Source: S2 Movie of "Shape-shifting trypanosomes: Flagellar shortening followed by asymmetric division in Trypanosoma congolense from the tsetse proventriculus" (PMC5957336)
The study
The authors infect tsetse flies with T. congolense savannah, a livestock parasite, dissect out the proventriculus (the valve between foregut and midgut), release the trypanosomes into culture medium over glass coverslips, and follow their development in vitro. In the fly, these cells would next migrate to the mouthparts.

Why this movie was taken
It is part of the basic description of how live proventricular trypanosomes behave in culture on glass. It is a single-panel, greyscale, transmitted-light view (it looks like phase contrast, but the mode is not stated for this movie), with no fluorescent marker shown. The strain is not stated; no treatment is mentioned. The time course runs from 2 to 14 h after the culture was set up, at ambient temperature (20°C) instead of the usual 27°C. There are 194 frames, about 3.7 min apart if evenly spaced (interval not stated). No clock or scale bar is visible in the first and last frames.

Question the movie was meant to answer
How do individual proventricular trypanosomes behave on the glass over these hours, and does their position, contact with the coverslip, movement or shape change?

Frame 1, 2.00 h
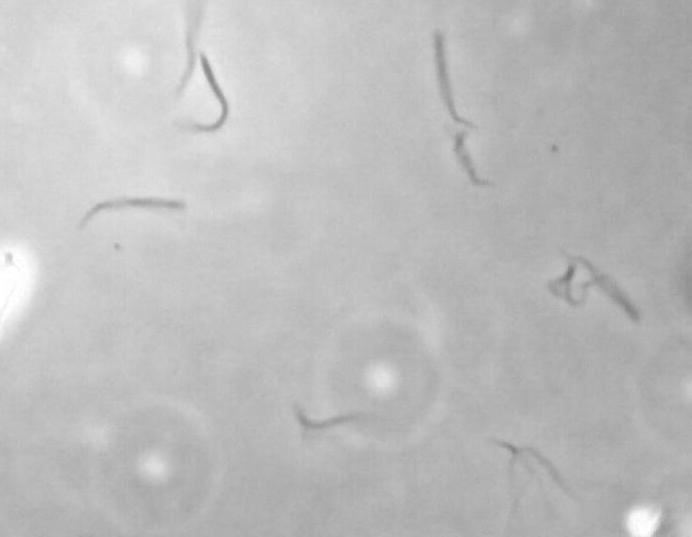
These slender cells are trypanosomes released from the tsetse proventriculus, the valve they would leave to reach the mouthparts. A subpellicular microtubule corset gives each body its elongated shape, and a single flagellum, attached along the body and beating, pulls the cell along, usually flagellar end first. From other work, proventricular forms are long, motile trypomastigotes. In the mouthparts, T. congolense becomes an epimastigote that anchors to the cuticle by its flagellum, through a junctional plaque resembling a hemidesmosome, and multiplies there. Here, glass stands in for that surface, so the movie can test whether cells settle, attach or remodel without the fly, at a temperature likely to slow them.

At 2 h the population is sparse and still largely elongated. Several cells lie almost entirely in the focal plane, extended or hooked, and so are probably close to the glass. Others fade along their length, so part of the body or flagellum is tilted out of focus or beating. The looped and forked figures could be neighbouring cells touching, one flexing cell caught in several positions, or division; one frame cannot decide. Nor does lying near the glass prove attachment: a tethered cell should keep one fixed point while the rest moves.

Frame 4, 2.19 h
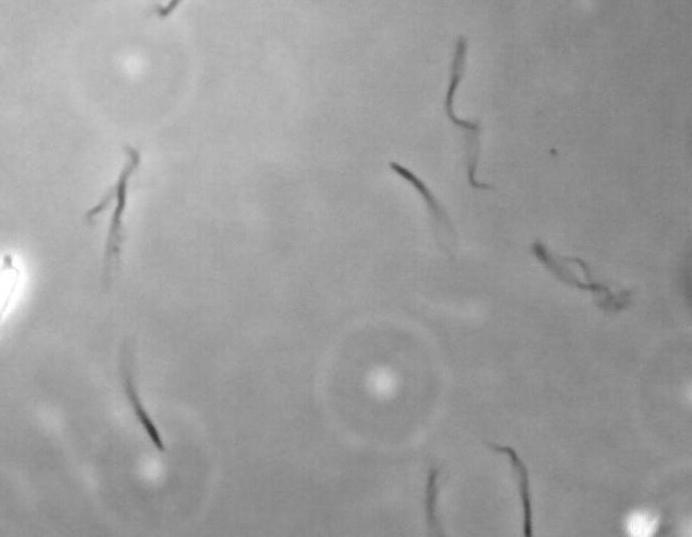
Two populations are now separable: some trypanosomes are already held to the glass by one end, while others swim through. Near the right side, two neighbouring cells each keep a thin, hooked tip in place for 11 minutes while their bodies swing or blur. The cell at the lower right does the same. Its forked outline at 2 h resolves into a single bending body, so it was probably one beating cell caught in several positions, not a dividing one.

The horizontal cell on the left stays put, then its body becomes mobile and seems to swing around an almost unmoved narrow tip, though another cell crosses it at the end. The held ends are the tapered ones, so they are probably flagellar, as in mouthpart attachment, but nothing here shows a junctional plaque. The flagellum evidently still beats at 20°C. Other elongated cells appear or vanish between frames, as expected of free swimmers. The intertwined group stays in place but remains ambiguous.

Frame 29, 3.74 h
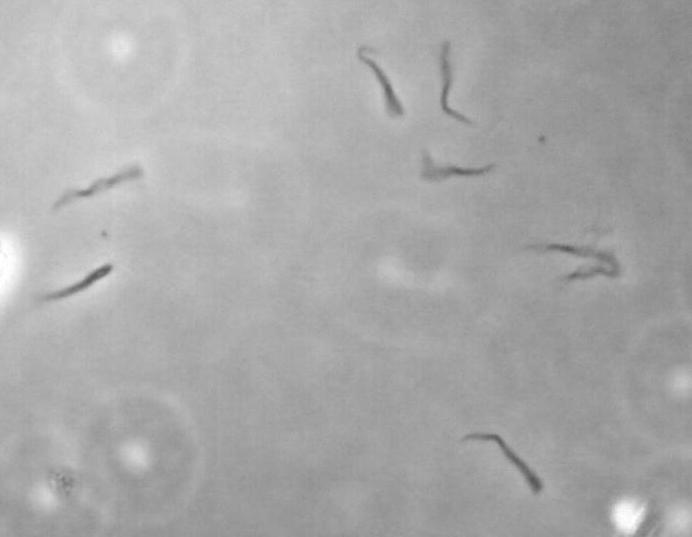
The trypanosomes held at 2.19 h are still held at 3.74 h, so these are lasting attachments, not brief touches. In the lower-right cell and the upper-right pair, the thin end keeps its place apart from a slight drift shared with a nearby speck, while the broader body swings, kinks or blurs. In the left cell the steadiest point lies a few micrometres behind the narrow tip, which only sways while the body swings widely; its hold is therefore near the flagellar end but probably not at the very tip.

In the lower-right cell, a short, thin length of the hooked end keeps its position and direction while the body pivots at the bend. Adhesion therefore probably spans a stretch of distal flagellum, leaving the rest free to beat. Whether a plaque has formed cannot be seen.

The intertwined group repeatedly rearranges into crosses, stars and a hairpin around one place, and around 3.6 h it opens briefly into two thin ends with separate bodies, so it is probably two cells anchored close together. The swimmers from 2.19 h are gone; two other cells, one beside the upper pair and one below the left cell, have yet to show a fixed point. Attached bodies remain elongated, so attachment precedes any obvious remodelling.

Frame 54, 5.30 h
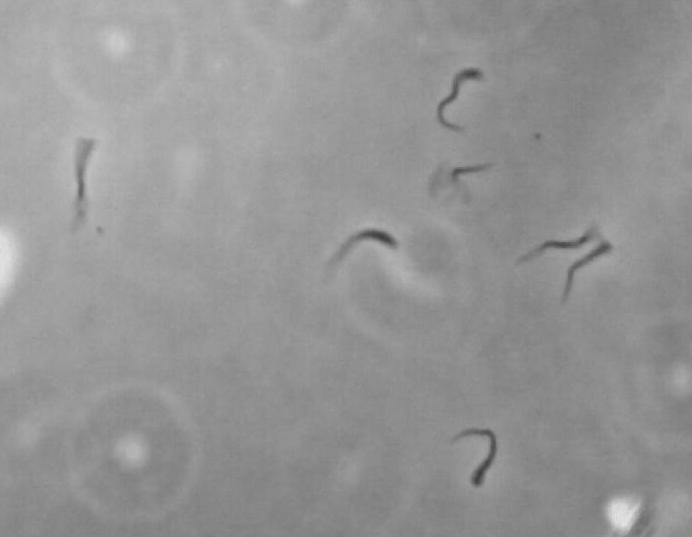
The anchored trypanosomes keep their sites, but in the left cell the hold is moving back along the body. The narrow tip, which only swayed earlier, begins to blur from about 4.2 h, and by 5.0 h both ends swing about a steady middle as the body turns upright. In other work, T. congolense first attaches by the flagellar tip and the attachment later moves to a position along the flagellum (PMC10734937); this cell probably shows that shift. The lower-right cell and the upper-right pair have not made it: their thin ends stay in place as their bodies fold, curl and reverse.

The intertwined group separates into two elongated cells, at 3.87 h and again at 5.30 h, each bending about its own nearly fixed point. That supports close neighbours anchored independently, not one dividing cell.

The two uncertain cells at 3.74 h have left, and later arrivals were also transient. The cell now at the centre is new and unproven. No visitor has clearly attached, perhaps because few are competent to adhere or because 20°C slows the process. The anchored bodies are still long, though already a little shorter than before: the left cell measures about 31 µm, against about 33 µm earlier.

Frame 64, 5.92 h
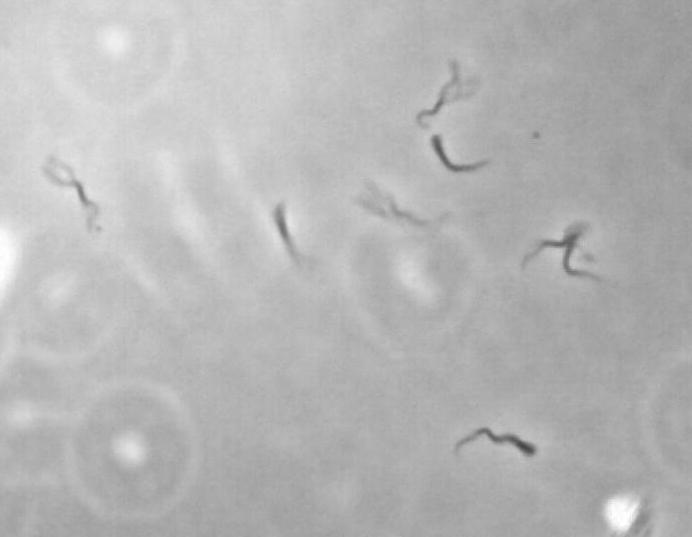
A second established trypanosome frees its flagellar tip. In the upper member of the upper pair, the thin end lay on one side until 5.36 h; by 5.42 h it has swung across to the other, and it then whips about a steady middle while the broad end leans the opposite way. The far-left cell already blurs at both ends around its middle. In the crowded pair, the left cell's thin tip barely moves, but its neighbour's swings gradually about a steadier kink further back. The lower-right cell and the lower member of the upper pair still keep a thin distal stretch nearly in place. The hold is therefore probably passing from the tip to a point further back, at different times in different cells.

The central newcomer does attach for a while. From 5.30 to 5.86 h its faint, thin end returns to one spot while its darker, broader body points up, down and to either side in turn. By 5.92 h the elongated cell nearby has left that spot, and another blurred cell has appeared beside it. A new arrival can therefore bind by or near its flagellar tip for at least half an hour and still let go. Identity across the gaps is inferred, but repeated return to one point fits a tether better than successive visitors. Anchored bodies remain slender, with no clear division.

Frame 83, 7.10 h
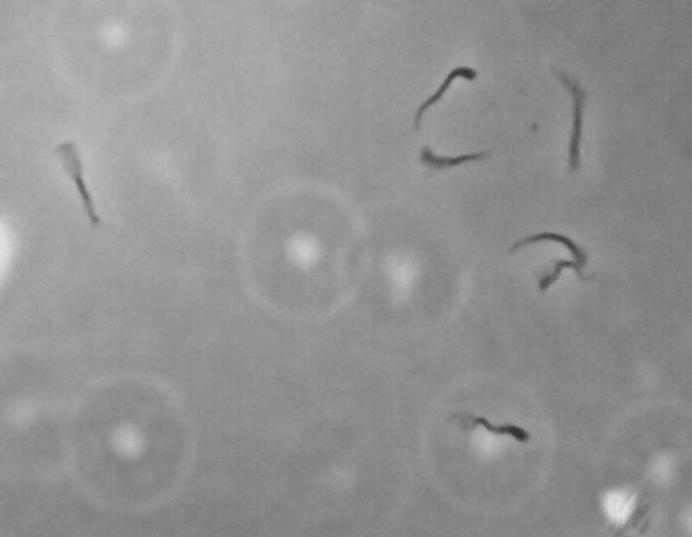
The lower-right trypanosome now loosens its flagellar tip. Its thin distal stretch had kept its direction for hours; from about 6.0 h it swings between sideways and steeply downward, curls and finally blurs, while the bend behind it keeps its place. The hold has thus probably moved back from the tip to the bend, as it did earlier in the far-left cell and the upper member of the upper pair. The far-left cell's narrow end sweeps sideways past a nearby speck and back about its middle. The lower member of the upper pair, by contrast, keeps its thin end fixed as its body swings and folds.

The attached population holds without gaining a member. Visitors pass beside the upper pair between about 6.2 and 6.5 h and others cross the lower field, but none keeps one place; the cell now to the right of the upper pair is unproven.

The anchored cells are also shortening: by this time the lower-right and far-left cells measure about 30 µm, against about 33 µm before 4.4 h. Rear ends already look broader beside the tapering thin halves. There is no clear division.

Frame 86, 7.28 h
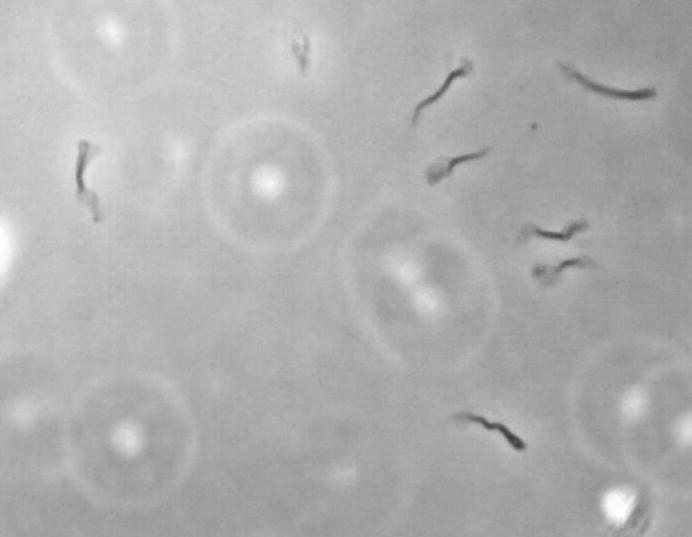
The attached population has probably gained a member. The unproven cell to the right of the upper pair kept its thin end at nearly the same spot for 11 minutes while its long, mostly straight body pointed down, up, down again and then sideways. Wide pivoting about one end suggests adhesion at or near the flagellar tip. Identity across the gaps is inferred, but repeated return to one point fits tethering better than successive visitors. This weakens my idea that binding is confined to cells already competent when plated.

The far-left cell supports a different anchorage. Its narrow end swings past a stationary speck that can make it look fixed, while the mid-body stays put. The lower-right cell's thin stretch sharpens into a hook, then softens again, consistent with a loosely held tip. The established pairs keep their sites. Visitors near the centre and lower left are gone by the next frame, and the anchored bodies remain slender.

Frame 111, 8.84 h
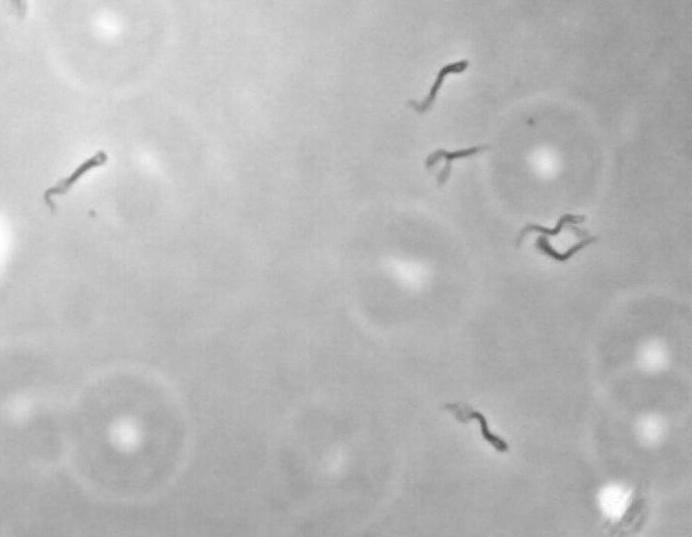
The new attachment at 7.28 h did not last, which suggests that early adhesion is reversible. The long cell right of the upper pair kept its thin end on one spot from 7.10 to 8.03 h, nearly an hour in all, its body pointing down, up and sideways by turns; by 8.09 h it was gone. It measured about 34 µm, while the far-left and lower-right cells were already near 29 µm, so shortening marks the long-attached cells. A weak flagellar contact may have to be strengthened to last, perhaps slowly at 20°C.

The six established cells hold their sites, and their rear ends begin to change. The far-left cell's blunt end shows a small bright centre from about 8.2 h, and the lower-right cell's opens into a bright-centred bulb at 8.66 h. A thicker, rounder or vacuolated rear could make it refractile; one frame alone could be tilt, but the far-left spot returns in frame after frame.

The lower upper-pair cell folds and reopens around an almost unmoved thin end. The far-left cell's narrow end sweeps well clear of the stationary speck while its mid-body stays put. The crowded pair, with thin ends pointing opposite ways, overlaps into a ring and then separates again, which favours independent neighbours. No cell is clearly dividing.

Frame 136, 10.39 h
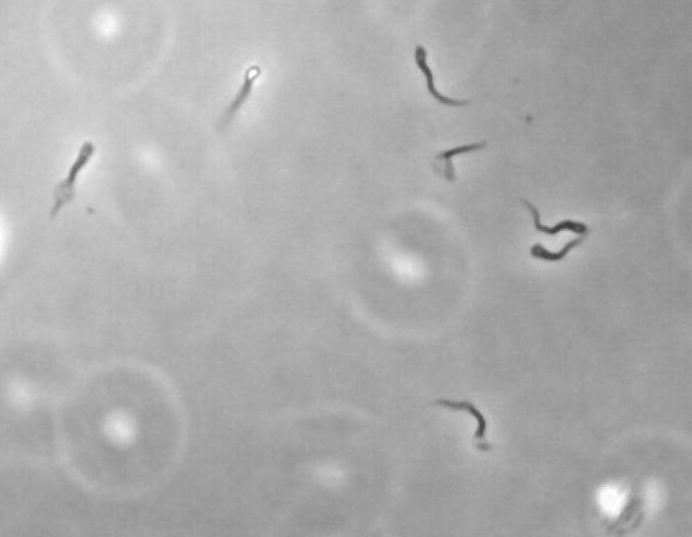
The six established trypanosomes have now held their sites for more than eight hours at 20°C, and all still beat and flex while their bodies remodel. Their rear ends are becoming refractile: bright-centred bulbs at the free, blunt end now recur in the far-left, lower-right and upper cells, and at times in the crowded pair and the lower upper-pair cell. They also keep shortening. The lower upper-pair cell measures about 21 µm, against about 24 µm before 4.4 h, so its stubby outline is not only folding. In other work, attached T. congolense likewise becomes shorter and rounder (PMC10734937).

The anchors still differ. In the upper member of the upper pair, the broad end swung over from one side to the other at about 9 h while the thin end crossed the opposite way about a steady middle. Since about 9.8 h its whole thin half has lain almost still. The upper cell of the crowded pair, whose tip was quiet at 5.92 h, now swings it upward about a steadier kink. The lower upper-pair cell keeps its thin end nearly unmoved while its body folds. Adhesion probably occupies different positions along the flagellum, though no plaque can be seen.

The crowded cells close into a ring and reopen, again as independent neighbours. A newcomer between the far-left cell and upper pair is unproven. No cell is clearly dividing.

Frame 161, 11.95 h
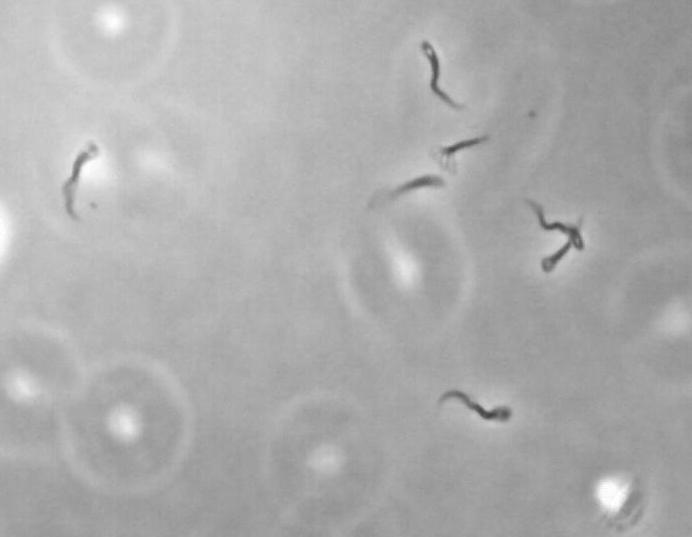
The six established trypanosomes hold into a tenth hour, and the upper member of the upper pair now keeps its whole thin half still. Over these 90 minutes its thin end barely moves in any frame while the broad half bends, so adhesion probably covers a length of flagellum reaching close to the tip. The far-left cell still moves both ends about a steady middle, and the lower-right cell's thin end blurs and folds back before reopening into a hook. The crowded pair's upper cell points its thin end more steadily, but it still sways about its kink. Rear ends stay blunt and bright-centred in most of the six, so the remodelling seen earlier persists.

Two visitors bind for a time. Between the far-left cell and the upper pair, an elongated cell keeps its thin end on one spot from 10.89 to 11.20 h while its body swings through wide angles; it is gone from there by 11.26 h. Below the upper pair, another thin end returns to one place from about 11.26 h onward as its body points up, sideways and down. It could be the same cell re-attached or a new one. New arrivals can therefore still attach by or near the tip nine hours after the culture was set up, but the hold may fail within minutes. No cell is clearly dividing.

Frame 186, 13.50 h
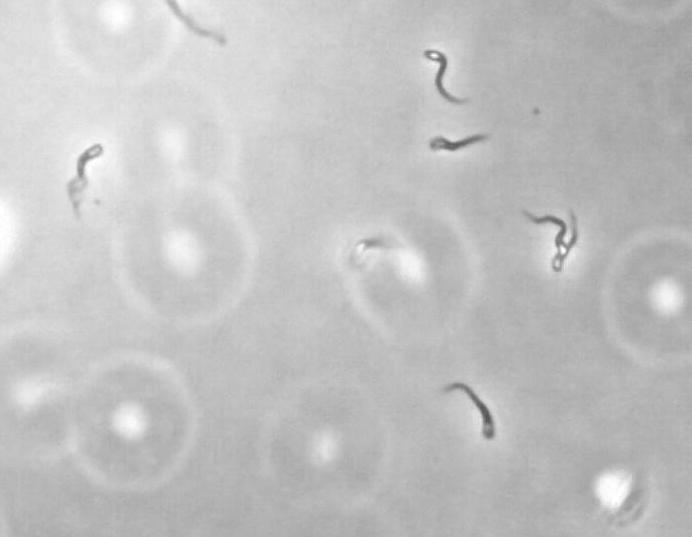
All six established trypanosomes remain held past eleven hours on glass, and the tethers differ consistently in where they hold. Both members of the upper pair keep their thin ends almost still while their bodies swing and fold. In the upper one this now spans more than three hours, so adhesion has probably come to include distal flagellum. The far-left cell see-saws instead, its ends swinging opposite ways about a steady mid-body, and the lower-right cell pivots near its bend as its tip blurs repeatedly. The upper crowded cell's tip has not settled: it swings between upward and sideways about its kink. Its neighbour separates and lies alongside before they cross again.

The candidate below the upper pair kept its faint end near one spot until 12.69 h, almost an hour and a half in all. From 12.82 to 13.19 h a thin end was held about 10 µm away, and then that spot too was vacated. This is probably one cell slipping and re-attaching, though successive visitors remain possible. From about 13.3 h a thin end holds at a third place nearby.

The bright rear ends are now present in all six and return at many angles, so they reflect a refractile, blunter posterior more than tilt. The cells are shorter than at the start, and none is clearly dividing.

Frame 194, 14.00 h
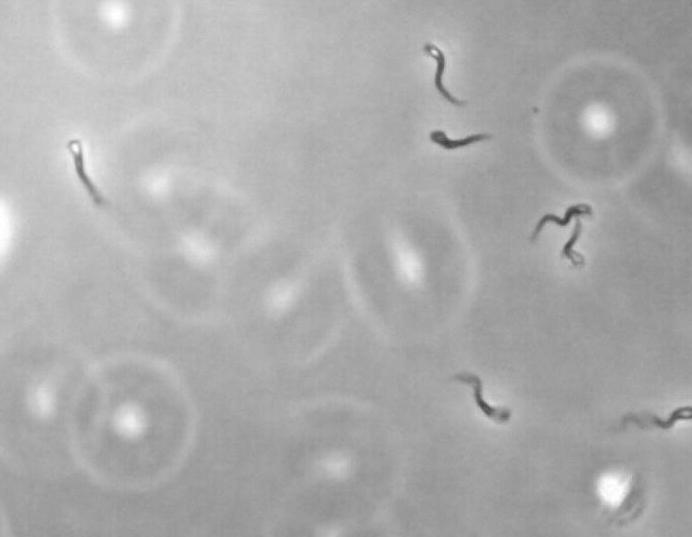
The movie ends with the same six trypanosomes held to the glass, still beating, but shorter and blunter than when they attached. The far-left cell now measures about 28 µm, the upper member of the upper pair and the lower-right cell about 26 µm, and the lower upper-pair cell about 19 to 20 µm, each roughly a fifth less than in the first hours. Their rear ends carry a bright, refractile centre. The lower upper-pair cell gives the clearest view of its grip: at 13.69 h its body hinges sharply at a kink while the thin stretch beyond barely moves. Adhesion in this cell therefore probably spans a length of distal flagellum. The far-left cell still see-saws about its mid-body, and the left crowded cell's tip swings downward by 13.75 h as its body uncrosses from its neighbour.

Swimmers still arrive and leave. The central visitor keeps its thin end close to one spot until about 13.8 h while its body swings round it, then is gone by 14.00 h, so it too held only briefly; the cell at the right edge is unproven. Lasting attachment thus remains confined to a minority, and these cells have remodelled without visible division. Whether they have become epimastigotes cannot be judged without markers for the nucleus and kinetoplast.

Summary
Proventricular trypanosomes swim by beating an attached flagellum. In the fly's mouthparts, other work shows that this flagellum also anchors the cell. Here some cells used glass as the surface. Six were held from the first quarter of an hour, though the crowded pair was clearly resolved as two cells only at about 3.6 to 3.9 h. All six kept their sites to 14.00 h, still beating at 20°C.

Other cells swam through or were held briefly. At least four holds by a thin end lasted about 20 to 90 minutes and then failed, at 5.3, 7.1, 10.9 and 11.3 h; a fifth began at about 13.3 h and had failed by 14.00 h.

The six attached cells remodelled. In several, the hold passed from near the flagellar tip to a point further back: by 5 h in the far-left cell, at 5.4 h in the upper member of the upper pair and from about 6 h in the lower-right cell. The four cells that could be measured shortened by about a fifth, roughly half of it by 7.3 h. Rear ends became blunter and, from about 8.2 h, refractile. No division is visible.

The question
Mostly answered. Position and contact are clear: six cells stay at their sites, apart from drift shared with nearby specks, while visitors come and go. The point of contact on the cell body moves back in some. Movement is swimming in free cells but pivoting, folding and see-sawing in bound ones; beating itself continues (5.30, 7.28, 10.39 h).

Shape changes too. The far-left cell goes from about 34 to 28 µm, the lower-right from 33 to 26 µm, the upper member of the upper pair from 31–34 to 26 µm and the lower member from 24–25 to 19–20 µm. A briefly held visitor at 7.5 h still measured about 34 µm, so the loss goes with long attachment. Tilt and bending make lengths approximate. The movie cannot show which part shortened, whether a plaque formed, or whether cells became epimastigotes.

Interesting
1. Attached cells shorten by about a fifth and their rear ends become refractile before any division. In other work, attached T. congolense becomes shorter and rounder and its flagellum shortens by about 30% (PMC10734937), and the related T. simiae also shortens after attaching (PMC10337175). I am fairly sure of the shortening and bright rears, unsure how much is flagellum and what makes the rear bright. Test: label the axoneme, nucleus and kinetoplast in cells fixed over time, and compare attached with swimming cells.

2. The anchor moves. Far-left, upper and lower-right cells begin with a quiet thin end and later swing it about a point further back, as the tip-to-side shift known for this species predicts (PMC10734937). The lower member of the upper pair keeps its thin end still throughout, and the upper member's thin half becomes still again after about 9.8 h. I am fairly sure of the changing pivots, unsure whether flagellum slides over a fixed plaque or new contacts replace old ones. Test: interference reflection or TIRF imaging with a plaque or paraflagellar rod marker, then electron microscopy of the same cells.

3. Early holds by or near the tip often fail within 20 to 90 minutes, while the six established ones last for hours. Adhesion may need strengthening, perhaps when the contact spreads along the flagellum, or only some cells may be competent. I am moderately sure, since visitors' identities across frames are inferred. Test: track labelled cells continuously at 20 and 27°C, and apply flow at different ages.

